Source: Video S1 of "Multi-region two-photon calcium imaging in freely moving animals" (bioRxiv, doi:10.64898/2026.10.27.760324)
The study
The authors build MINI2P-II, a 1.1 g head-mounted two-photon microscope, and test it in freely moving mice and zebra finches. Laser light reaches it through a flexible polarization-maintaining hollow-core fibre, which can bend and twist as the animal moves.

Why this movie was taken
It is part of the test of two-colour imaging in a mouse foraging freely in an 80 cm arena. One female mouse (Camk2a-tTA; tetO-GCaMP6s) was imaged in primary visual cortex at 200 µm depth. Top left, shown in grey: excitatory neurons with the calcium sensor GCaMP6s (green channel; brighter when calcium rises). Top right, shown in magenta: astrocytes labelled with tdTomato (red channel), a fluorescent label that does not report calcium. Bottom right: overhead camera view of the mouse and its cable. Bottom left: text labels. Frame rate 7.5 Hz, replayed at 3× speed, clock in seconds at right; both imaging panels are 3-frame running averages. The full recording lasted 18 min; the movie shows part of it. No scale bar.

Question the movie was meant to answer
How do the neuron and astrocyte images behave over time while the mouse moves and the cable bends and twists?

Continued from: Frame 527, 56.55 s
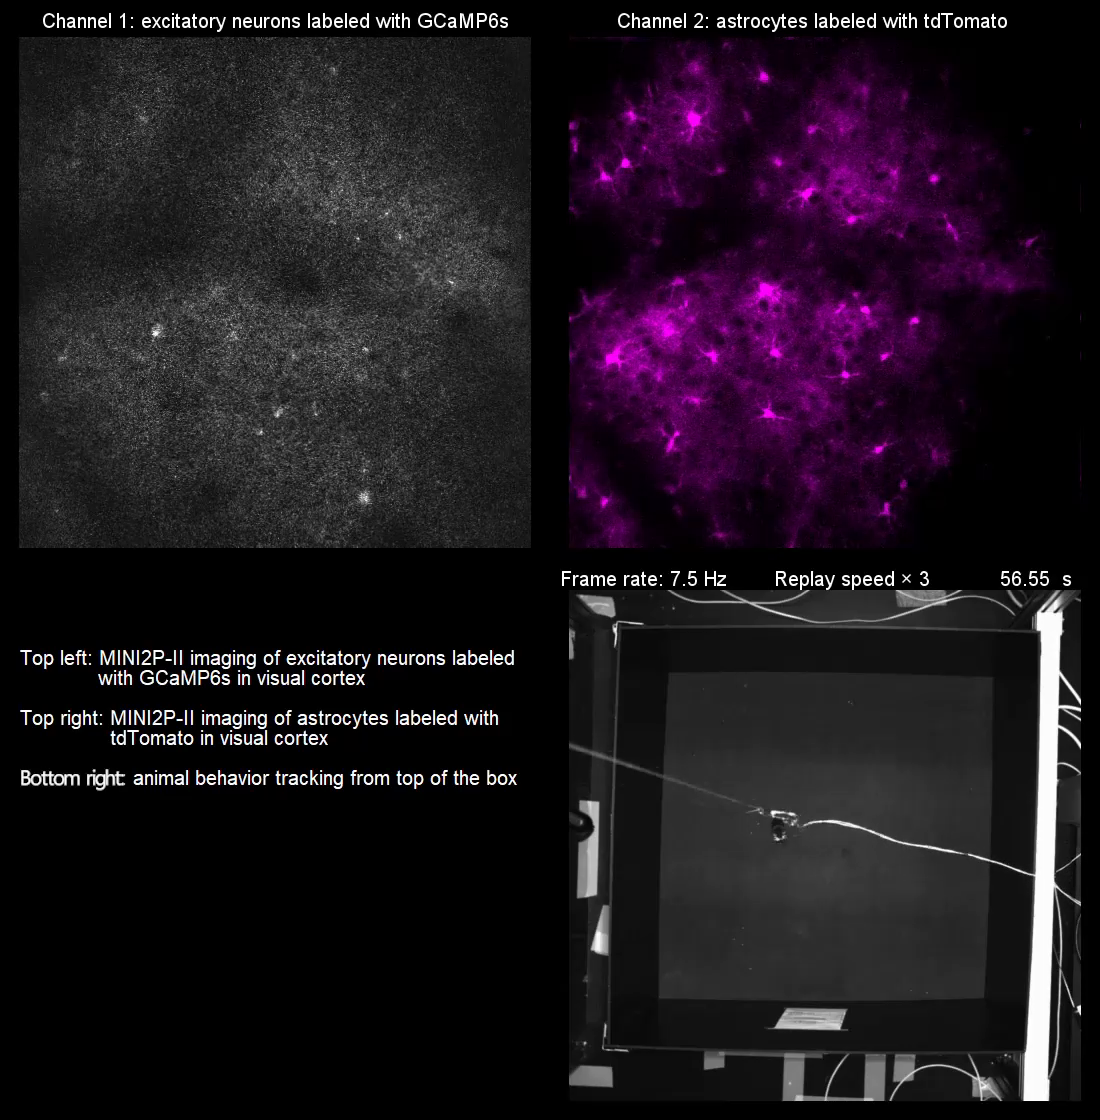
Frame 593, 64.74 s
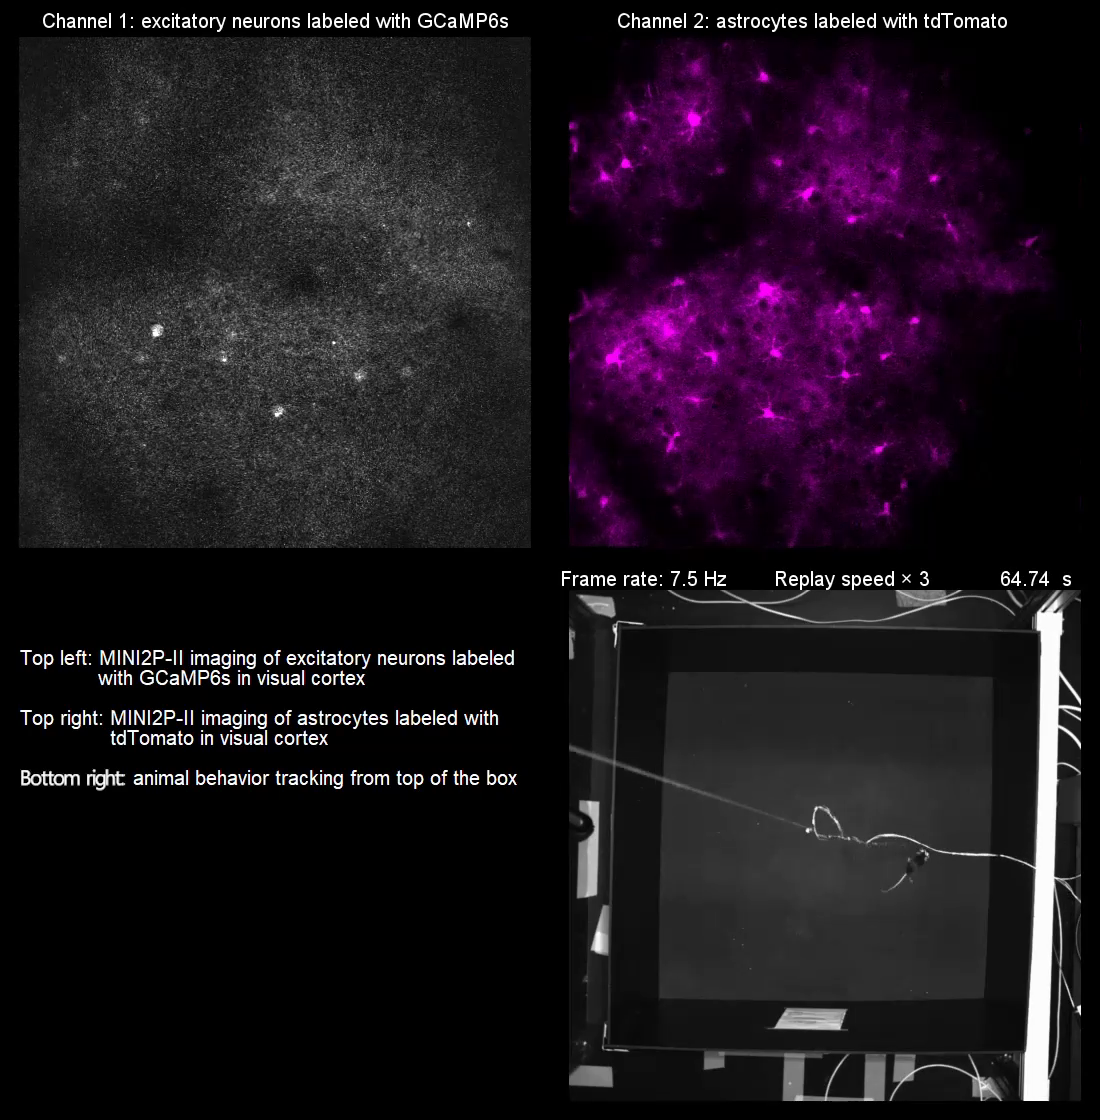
The excitatory population keeps exchanging active cells, nearly all of them ones used before. The far-left neuron dominates early, brightest near 57.6-58.2 s and fading by about 61 s. The left-side soma is nearly lost at 57.98 s, bright at 59.28 s, dimmer near 60.2 s and bright from about 61 s onward, probably through repeated firing bouts. The crescent-shaped neuron brightens to a plateau from 59 to 60.7 s, then fades; its left neighbour, the recurring soma, is bright at 64.74 s. The cell right of centre switches on near 61.1 s, and thin processes extending from its soma light up by about 61.6 s, as expected when back-propagating spikes carry calcium entry into dendrites. It stays high until about 63.1 s and then declines, while a cell at upper right is bright around 63.2 s.

Near 59.1 s the upper-right spot that flashed around 5 s lights up again with branches in the same places, then fades over about a second, so one process was probably active twice.

The mouse stays beneath its cable until about 60.7 s, then moves right. Several switches precede this, so departure did not trigger them all. Most astrocytes hold position as the cable forms a loop; one upper-right process fades, suggesting a slight focus shift, but not enough to explain opposite changes in neighbouring neurons.

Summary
In upper-layer mouse visual cortex, firing lets calcium into excitatory neurons and brightens GCaMP6s, whose slow decay smooths spiking over a second or more. Astrocytes carry tdTomato, so they show structure, not activity. For about 65 s, neuronal activity stayed sparse and kept changing hands, largely among cells that were used again and again. Four initially bright somata faded by 2.99 s, and two of them dominated again near 11 s. The crescent-shaped neuron was active around 6-12, 16-21, 29-33, 42-52 and 57-62 s. Neighbours joined together near 10 s, and most of the active set was replaced between 24.70 and 29.64 s as the mouse reversed direction. The number of active cells followed behaviour: about six stood out at any moment while the mouse walked and turned (0-31 s), about two during the near-stationary period (33-53 s), and about five once it shifted posture and moved off. Individual cells still switched on and off in every phase, so movement does not determine which ones fire. Visual, locomotor, arousal and spontaneous drive could all contribute.

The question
Neurons and astrocytes behave differently: individual neurons brighten and fade independently, while astrocytes keep the same displayed position and nearly the same brightness. Compare 0.00, 9.36, 24.70, 40.56 and 64.74 s, with the mouse in different places and the cable straight, bent or looped. The movie clearly supports steady excitation and usable single-cell images in both channels, but answers the whole question only partly. A changing strip along one edge, which repeats the opposite side of the field, shows that the frames were realigned; the strip is widest, about 1% of the field, at 33-41 s. Fixed astrocyte positions therefore do not measure tissue movement. In the same period the astrocyte haze dimmed by about 5% and largely recovered by 50 s, so a small focus or light change is likely. Three-frame averaging also hides brief jitter. Cable twist is not shown here (the authors' regression reports no significant link between twist and either signal), and 65 s cannot establish stability over 18 min.

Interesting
1. Fewer neurons were active while the mouse stood nearly still. Locomotion raises visually driven activity of V1 excitatory cells in head-fixed mice (PMC5030095), so locomotor gain or a moving scene could explain this. The drop is well supported, and 5% dimming is too small to produce it, but there is only one long pause. Running speed, eye and head tracking, and darkness trials across all 18 min would test it.

2. A bright spot with thin branches flashed near 5 s and again near 59 s in the same place with similar branches, and the cell right of centre showed lit processes attached to its soma at 61.6 s. These are probably dendrites filled with calcium by back-propagating spikes; for the isolated spot a local event is equally possible. Faster volumetric imaging of sparsely labelled cells, linking soma to branch, would separate these.

3. A few neurons carry much of the activity: the crescent-shaped neuron and its left neighbour were each lit about 40% of the time, and the cell right of centre about a third. Reuse is certain; recurring ensembles with shared input are speculative. Correlations across all 18 min, compared with time-shuffled traces and aligned to gaze and locomotion, would test this.

